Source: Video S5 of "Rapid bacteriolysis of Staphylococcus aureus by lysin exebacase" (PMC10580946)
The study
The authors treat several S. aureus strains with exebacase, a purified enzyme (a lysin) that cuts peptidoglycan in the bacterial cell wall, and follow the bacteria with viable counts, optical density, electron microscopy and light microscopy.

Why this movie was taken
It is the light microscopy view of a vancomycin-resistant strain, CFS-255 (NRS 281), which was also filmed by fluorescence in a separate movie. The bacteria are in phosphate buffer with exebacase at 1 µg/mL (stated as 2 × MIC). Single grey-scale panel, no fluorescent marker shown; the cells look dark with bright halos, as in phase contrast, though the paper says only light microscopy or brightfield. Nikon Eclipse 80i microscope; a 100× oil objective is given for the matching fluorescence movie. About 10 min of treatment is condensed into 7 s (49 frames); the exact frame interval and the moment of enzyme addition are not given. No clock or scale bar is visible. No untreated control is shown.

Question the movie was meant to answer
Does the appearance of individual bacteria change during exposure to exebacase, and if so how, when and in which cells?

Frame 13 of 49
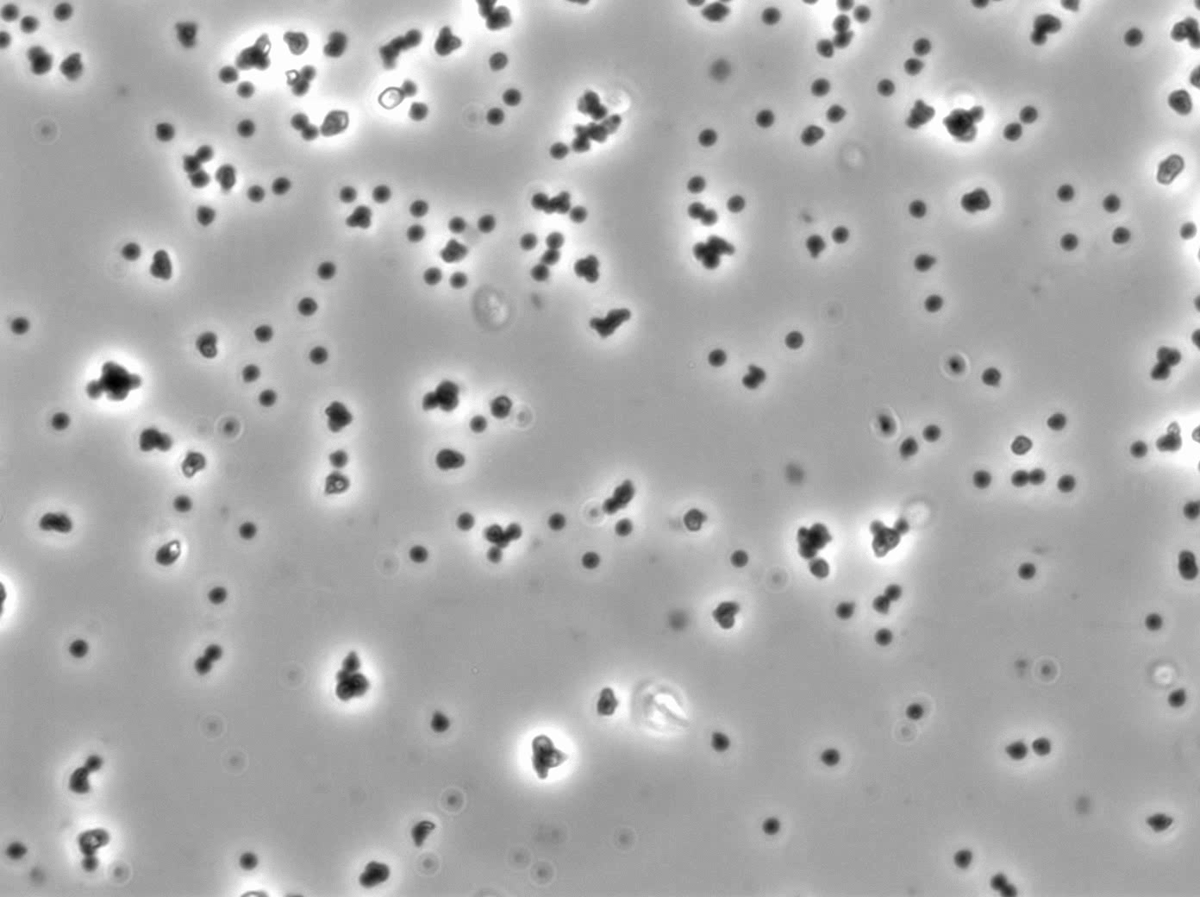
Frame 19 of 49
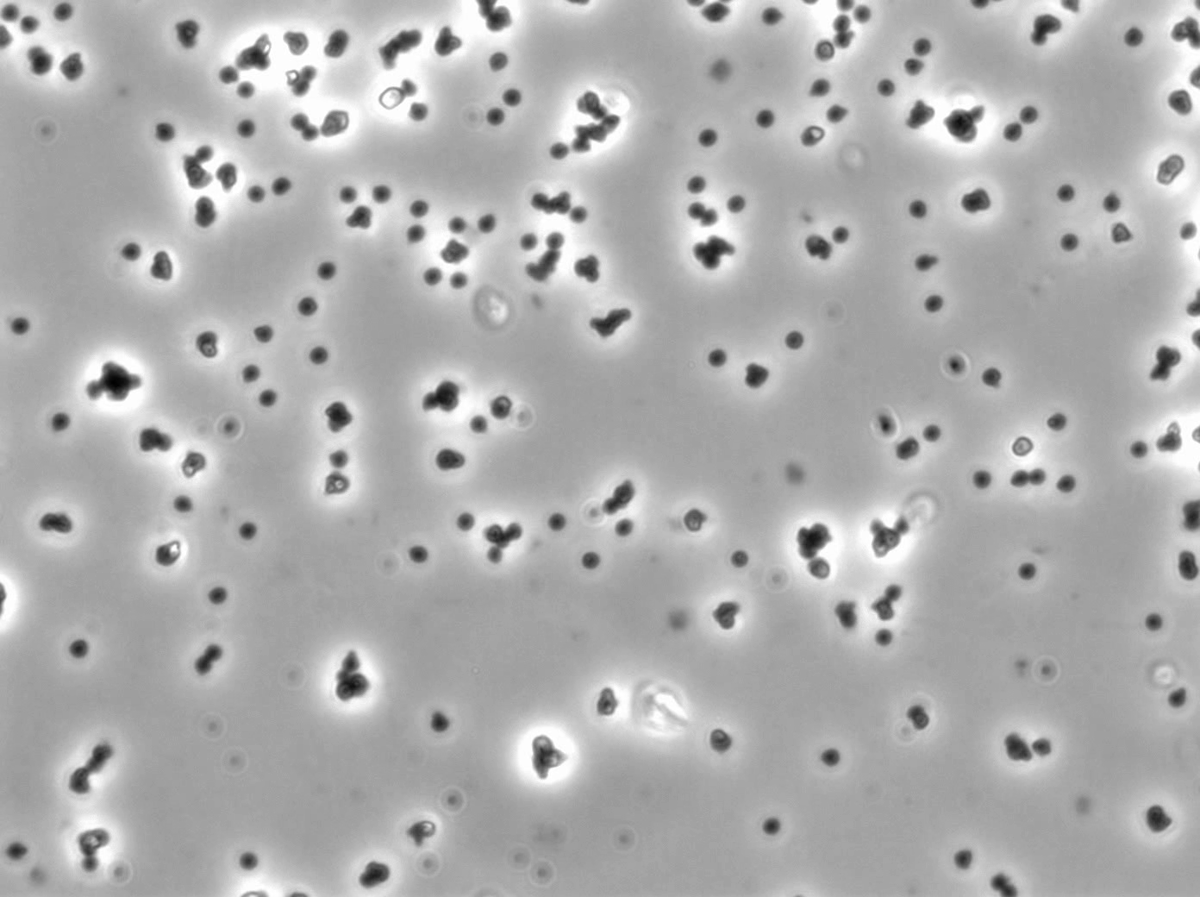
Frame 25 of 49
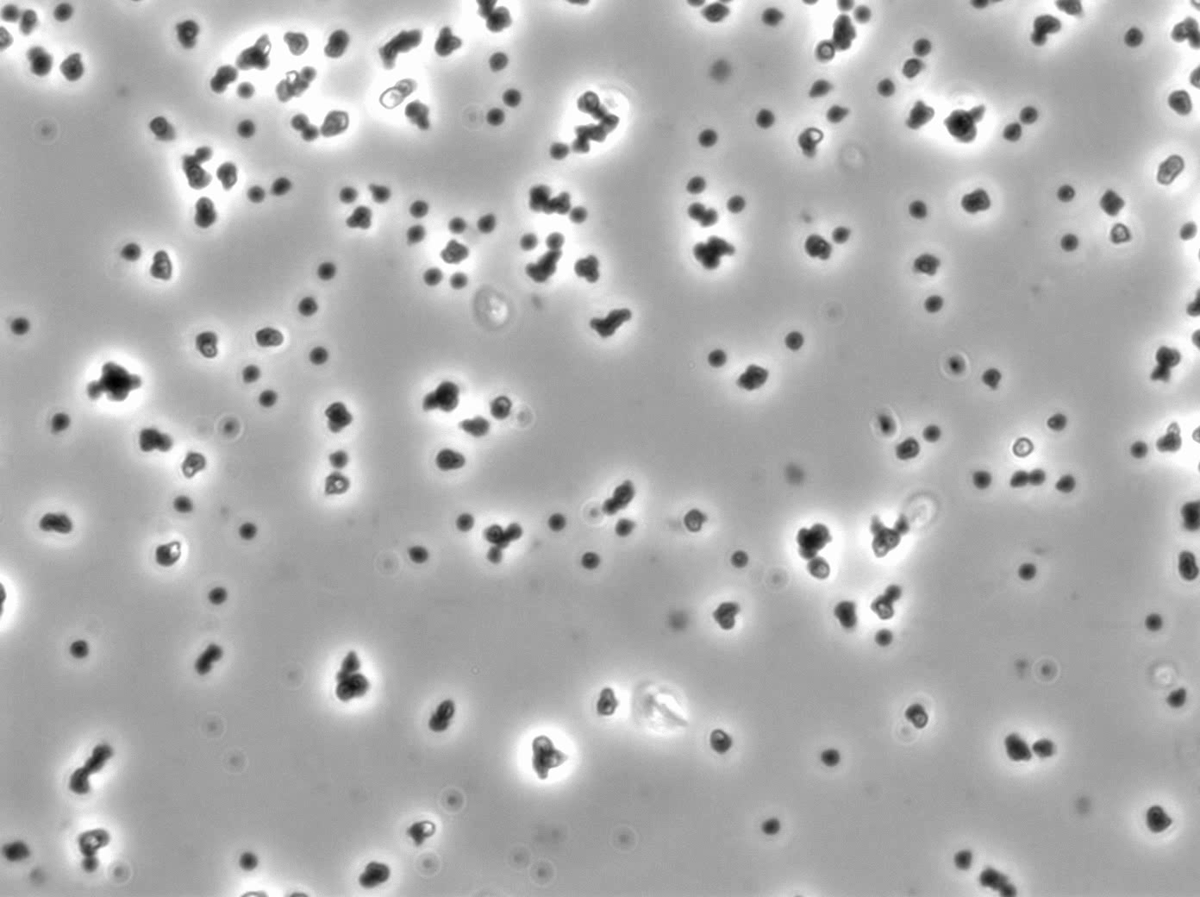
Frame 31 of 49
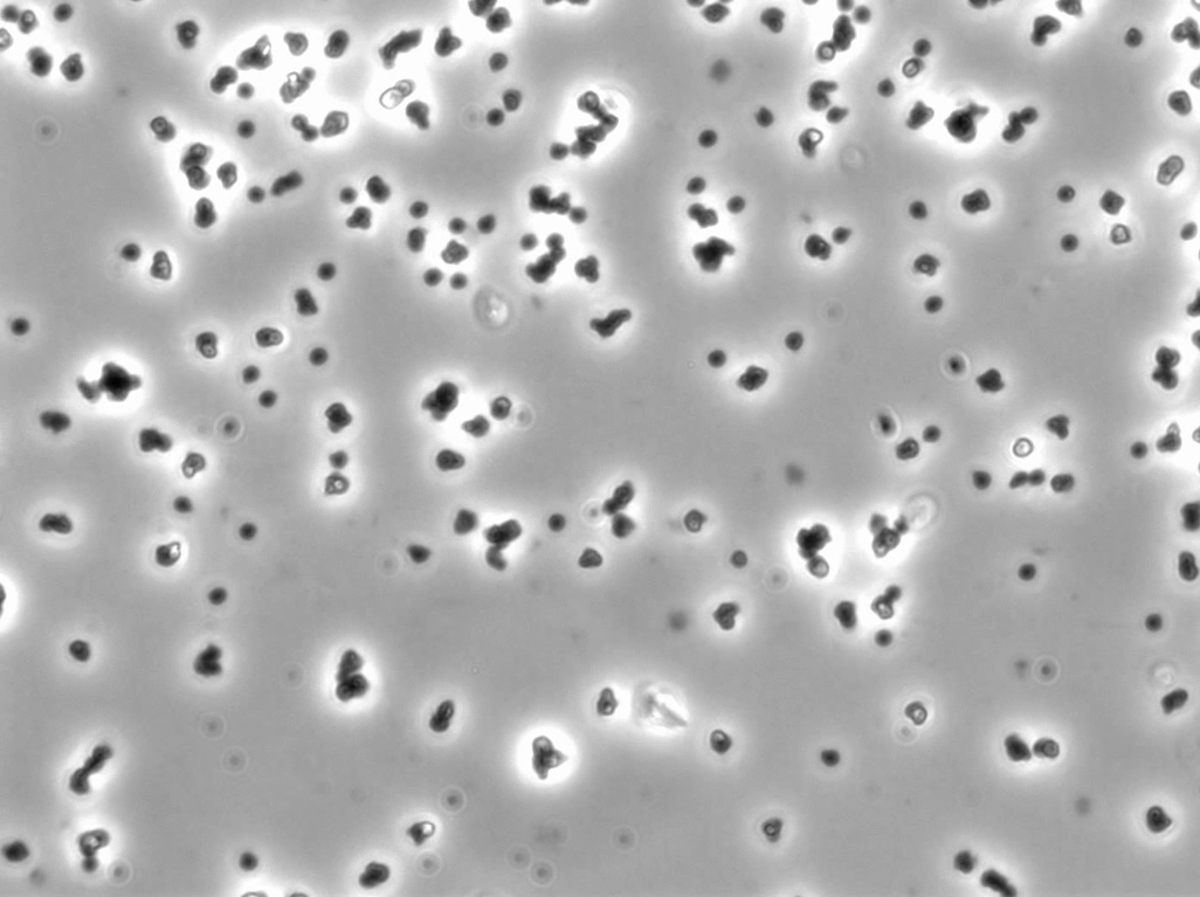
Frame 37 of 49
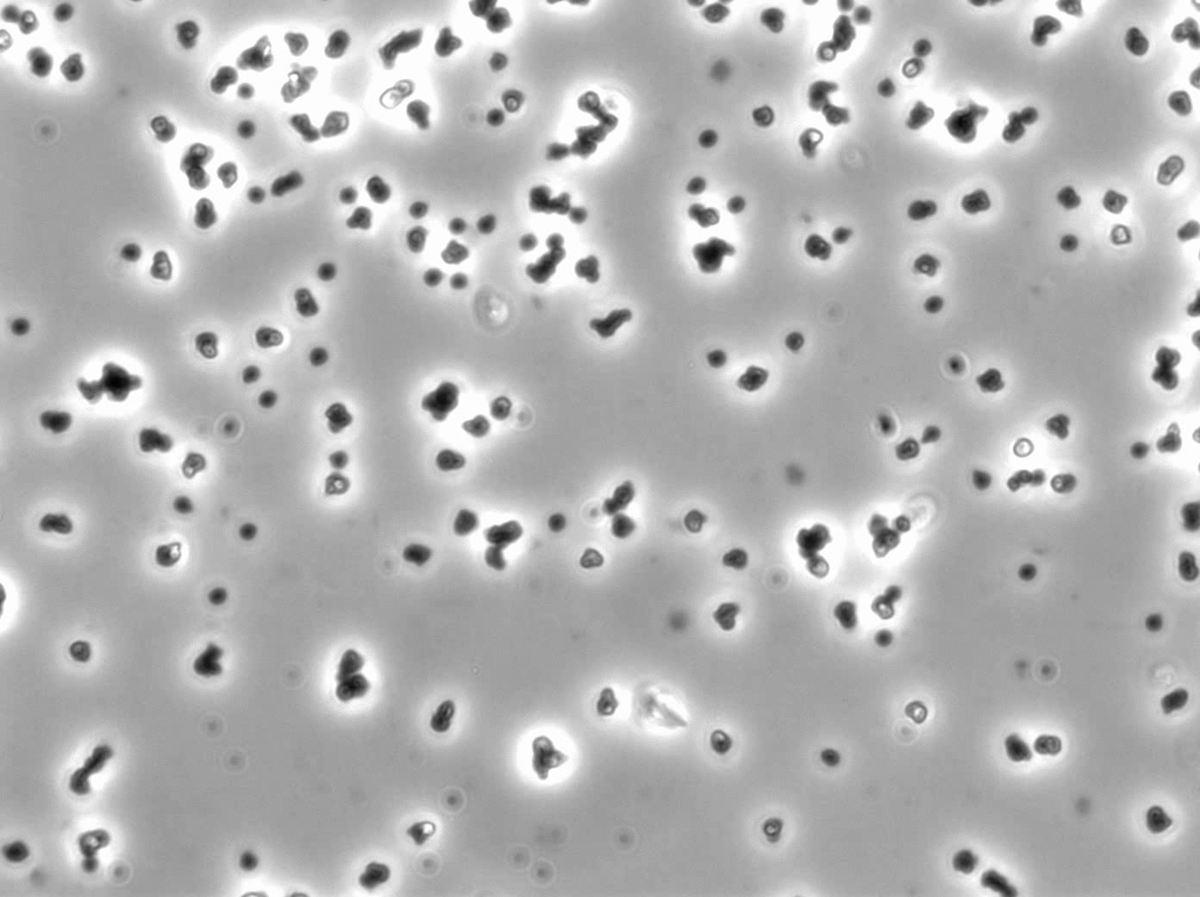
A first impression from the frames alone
Many failed bodies hold one compact, off-centre pale spot beside dark material, suggesting separate compartments rather than uniform leakage. Seen: after enlarging, several bodies develop a sharply limited pale spot or pale end while the rest stays dark, and the arrangement lasts for many frames. The frame-20 spindle becomes an oval with a pale end by about frame 27, and the cell that enlarges near frame 10 keeps a pale spot on one side. Inference: general leakage from one continuous compartment should pale it evenly. A pale spot could instead be the vacated sacculus left behind as the protoplast moves out through the gap, a fluid-filled vacuole-like space, or one leaky lobe next to a sealed one. The first option would mean that pale area reports where the cytoplasm has moved, not how much has escaped. Lens effects in curved phase-contrast objects could mimic it.

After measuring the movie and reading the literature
Burst side of lysin-treated cocci often pales first
In one film of enzyme-treated Staphylococcus cells, 34 of 37 cells that suddenly bulged paled more on the bulging side than on the opposite side over the next nine frames, so the fading is uneven, although what separates the pale part from the dark part is unknown.

What cannot be settled comes first. This film has no wall, membrane or cytoplasm label, no focus series and no untreated control, so it cannot show what separates pale from dark material.

The observation itself holds. A lysin cuts the wall that resists the cell's turgor, and both named cells swell abruptly and then carry a lasting pale region beside dark material. Of 79 isolated cocci, 47 showed such a step, a lower bound. Interiors became more uneven in 30 of 39 bodies, while unchanged cells did not. A single compact spot is only one form: some bodies stay dark and some end as pale rings.

Tools add a direction. At matched distance from the edge, the bulging side paled more than the trailing side in 34 of 37 bodies between 2 and 11 frames after bursting. On the perpendicular axis this was 16 of 38, as chance would give. The trailing side stayed within 10 grey levels of its pre-burst value in 31 of 37. Line profiles of cells 35, 33 and 2 show the lobe arriving dark and paling later.

Some measurements narrow this. The bulging side became clearly paler than the intact cell in only 18 of 37; part of the change is a fresh, dark bulge returning to ordinary darkness. The bias fell to 22 of 34 at 8 to 17 frames, and to 25 of 33, with 5 reversed, when followed to the end. Early direction is well supported; a lasting division of every body is not.

The vacated-wall idea predicts the opposite direction and fails as a rule, though cell 42 may be an example. A local breach, with loss near the bulge and a dense residue beyond, fits best but is inferred. Free fluid should even out across a micrometre in far less than minutes (established physics), so contrast that does last suggests a gel-like residue or a barrier. A septum sealing one half is possible; none is resolved. DNA is probably not the main residue, since DAPI vanishes quickly in another film of this strain. Halo and lens effects remain a real rival, as halos brighten and pixels clip.

The paper reports local expansion with likely extrusion in this video, not the paling. The nearest opened paper describes bulging followed by redistributed contrast in lysin-treated Acinetobacter; extrusion through lysin-made holes is known in Gram-positives. What is left is a counted directional detail in one film: a modest, new case of a known kind.

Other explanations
1) Vacated sacculus as the general rule (about 10%): predicts trailing-side paling; 3 of 37 reversed by more than 8 levels against 29, and 5 of 33 reversed when followed to the film end. Cell 42 may be a real case (footprint 69 to 108, lobe 45 to 62). The footprint and the sacculus were not labelled, so it is not excluded for single cells. 2) Sealed compartment, such as one daughter half behind a completed septum (about 20%, may coexist with the main explanation). For: 31 of 37 trailing sides keep pre-burst darkness. Against: no septum is resolved and some spots grow to fill the body. 3) Fluid vacuole or internal vesicle (about 15%) for round enclosed spots (73, 76, 26, 0): shape fits, untested. 4) Optics alone (thin lobe, halo, lens; about 20%): saturated pixels rise from 1.8% to 5.8% and the halo is brighter beside large bodies. Against: depth matching, null result at 90 degrees, lobes first dark then pale. Focus inversion untested. Rivals overlap, so the figures do not sum to 100.

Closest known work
Nearest: PMC10714810 (passages opened), lysin 1D10 on Acinetobacter: local bulging at septum or pole, then a change in phase contrast read as spatial redistribution of cell content. Same: local bulge followed by uneven contrast. Differs: Gram-negative, cecropin fusion, and no side-by-side measurement in the passages read. PMC9981463 (passages opened): endolysin on Listeria and Enterococcus, extrusion through wall punctures, protrusions filling with cytoplasm. Same extrusion; differs in species and osmoprotection. PMC5589764 (passages opened): endolysin holes in Bacillus, protruding membrane, ghosts with largely intact wall and internal vesicles; differs in species and internal expression. PMC3565739 (passages opened): theory and TEM of lysin wall holes in streptococci; no time course of paling. PMC6760813 (passages opened): S. aureus clpX ghosts torn at the incomplete septum; no lysin. Left as new: only the direction and count of the uneven paling in S. aureus under exebacase.

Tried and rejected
Enclosed-hole detector: crashed, then failed on known cell 35 because its spot opens to the halo. Ray-based spot detector: 23 of 39 earlier events at frame 49, but also 10 of 47 before the burst and 17 of 79 in frame 1 at the same threshold; missed cell 33 and marked halos, so not used. It flagged 15 of 32 'no-event' cells, most of them visibly altered bodies that missed the area threshold; the event count of 47 is therefore a lower bound. First lobe-core comparison (32 of 39) was open to edge blur and was replaced by the depth-matched test with a 90-degree control. DAPI film: cells too small, no matching phase image.

